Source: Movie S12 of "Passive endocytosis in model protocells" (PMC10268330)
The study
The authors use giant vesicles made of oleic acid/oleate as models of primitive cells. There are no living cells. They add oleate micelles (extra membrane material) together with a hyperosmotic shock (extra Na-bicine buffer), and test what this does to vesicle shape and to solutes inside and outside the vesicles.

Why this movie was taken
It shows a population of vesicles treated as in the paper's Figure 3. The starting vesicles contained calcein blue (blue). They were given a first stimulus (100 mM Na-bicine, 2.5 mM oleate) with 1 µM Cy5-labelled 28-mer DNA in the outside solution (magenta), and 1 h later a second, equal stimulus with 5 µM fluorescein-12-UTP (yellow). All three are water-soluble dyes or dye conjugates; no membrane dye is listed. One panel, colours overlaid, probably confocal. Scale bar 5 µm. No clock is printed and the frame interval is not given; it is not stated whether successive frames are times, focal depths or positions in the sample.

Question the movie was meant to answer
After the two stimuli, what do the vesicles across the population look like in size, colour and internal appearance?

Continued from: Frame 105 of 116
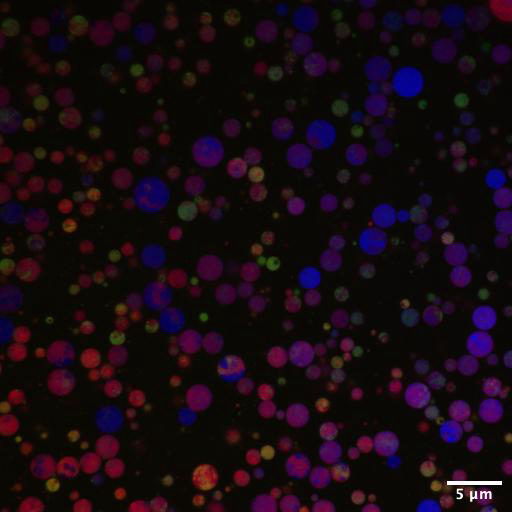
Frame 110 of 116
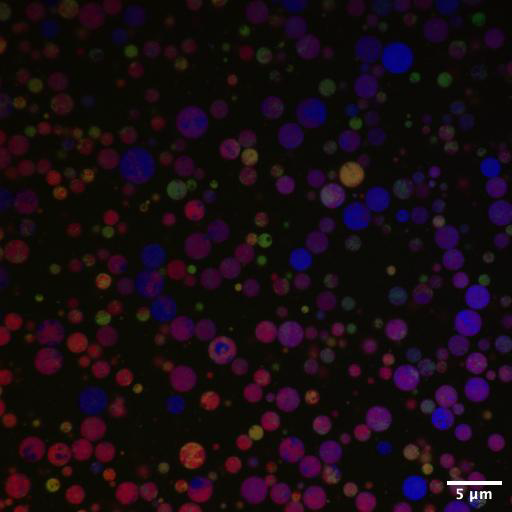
The protocells keep their mixtures sealed, and one gives the best view yet of nesting. The 2.5 µm vesicle with sharply bounded regions loses its calcein-rich edge patches and instead shows a calcein-rich crescent around a small spot, ringed by DNA-rich material. The calcein-rich part has nearly twice the calcein of the ring and only about a sixth of its Cy5. Most vesicles keep their widths meanwhile, so the change probably reflects a host that turned, or compartments that moved inside it. Compartments within one host explain this better than side-by-side vesicles, though without a membrane dye stacking is not excluded. Calcein here may be original lumen walled off from DNA-bearing solution.

A vesicle rich in both fluorescein-UTP and Cy5-DNA, with little calcein, sharpens from a blur to about 2.3 µm beside a calcein/DNA-mixed one that also emerges. A calcein neighbour stays the same width, so both probably settled into the plane. The first probably holds mostly outside solution, including some from the second stimulus, so strong UTP signal is not confined to small vesicles.

Two calcein vesicles stay fixed while most neighbours drift about 1–2.5 µm, supporting attachment to the glass. Another calcein vesicle's DNA patches fade, probably moving out of the plane.

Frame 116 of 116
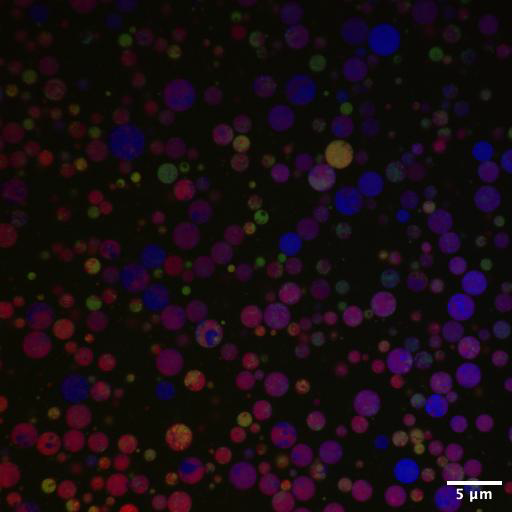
The protocells end as they began, a stable mixture of sealed vesicles with different contents, with no fusion, bursting or division visible here. Most drift together by about 1.5 µm, while two calcein vesicles hardly move, again suggesting attachment to the glass.

A patchy DNA-rich vesicle emerges from a faint spot to about 2 µm, and a nearby mixed one sharpens and widens within a frame. The UTP/DNA-rich vesicle also broadens slightly, from about 2.3 to 2.5 µm. They show no fusion partners and most other vesicles keep their widths, so these few probably settled further into the plane; neither growth nor a general change of focus is needed.

The nested vesicle keeps its calcein-rich body through the drift, though it now sits nearer one edge. Staying within the host while shifting fits a mobile internal compartment or a turning host. Another DNA-rich vesicle keeps several calcein patches, and a UTP-bearing one its voids. Infolding after the stimuli probably produced some of this nesting, but no infolding event was seen, and only a membrane dye could prove the walls.

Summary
These protocells are oleic acid/oleate bilayers around water. Micelles supply extra membrane while hyperosmotic buffer draws water out, and the resulting excess membrane can fold inward and trap outside solution; osmotic shrinkage alone does this in phospholipid giant vesicles (PMC10859933). Both stimuli preceded frame 1, so the movie shows the outcome, not the infolding. No clock is printed, but smoothly slowing drift shows that frames are successive moments.

Throughout, vesicles kept distinct mixtures of calcein, Cy5-DNA and fluorescein-UTP, with no visible fusion, bursting or division. Changing focus explains the abrupt, shared broadening by frame 16 and the shared dip near frame 66. Individual vesicles that widened beside steady neighbours, including a large DNA-rich sphere after frame 76, probably settled into the plane. Slanted vesicles in frames 50–61 reflected field movement during scanning. Cy5 faded slowly in steady vesicles while new arrivals were brighter, which fits bleaching; the calcein drop at frame 75 was a changed setting. A current from about frame 92 renewed the field. By frame 105 several overlapping pairs had separated unmixed, and one calcein vesicle had stopped dead, probably stuck to glass. DNA patches, calcein-rich bodies and dark voids stayed with their hosts, and some shifted within them, supporting internal compartments.

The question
The movie answers this partly. Size and content are clear: roundish vesicles range from under 1 µm to about 4 µm, and neighbours differ from calcein-dominated to DNA-rich, mixed or UTP-bearing (frames 1, 21, 76, 116). Strong UTP signal is commonest in small vesicles, but one of about 2.5 µm also carries it. Interiors are uniform, patchy, grainy, voided or apparently nested (frames 21, 36, 53, 110, 116).

Infolding fits the patches but was not seen. Compartment walls are unlabelled, and uneven calcein detection plus Cy5 bleaching prevent reliable proportions. The movie cannot show when compartments formed.

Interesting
1. One vesicle about 1.8 µm wide holds DNA throughout but UTP in only part of it, with a sharp boundary (frames 24–47). The parts may have trapped solution at the first and second stimulus. The boundary is well supported; its origin, and whether this is one vesicle or two stacked, are open. Imaging a membrane dye in three dimensions through both stimuli would tell.

2. Calcein-rich, DNA-poor bodies sit within DNA-rich surroundings (frames 53–91, 110–116), with nearly twice the calcein and about a fifth of the Cy5. Original lumen may be walled off while DNA solution enters around it. I am fairly confident of separate compartments, less of this route. Bleaching one compartment would test separation. Uniform DNA-rich spheres 3.6–3.8 µm wide with little calcein may instead have formed around outside solution, or leaked and resealed.

3. Several UTP-bearing vesicles keep dark voids over many frames. These could be internal vesicles poor in all three dyes, or oleic acid droplets formed if local conditions favour oil over bilayer. The voids are well supported; their identity is open. A neutral-lipid dye and electron cryomicroscopy could separate the two.

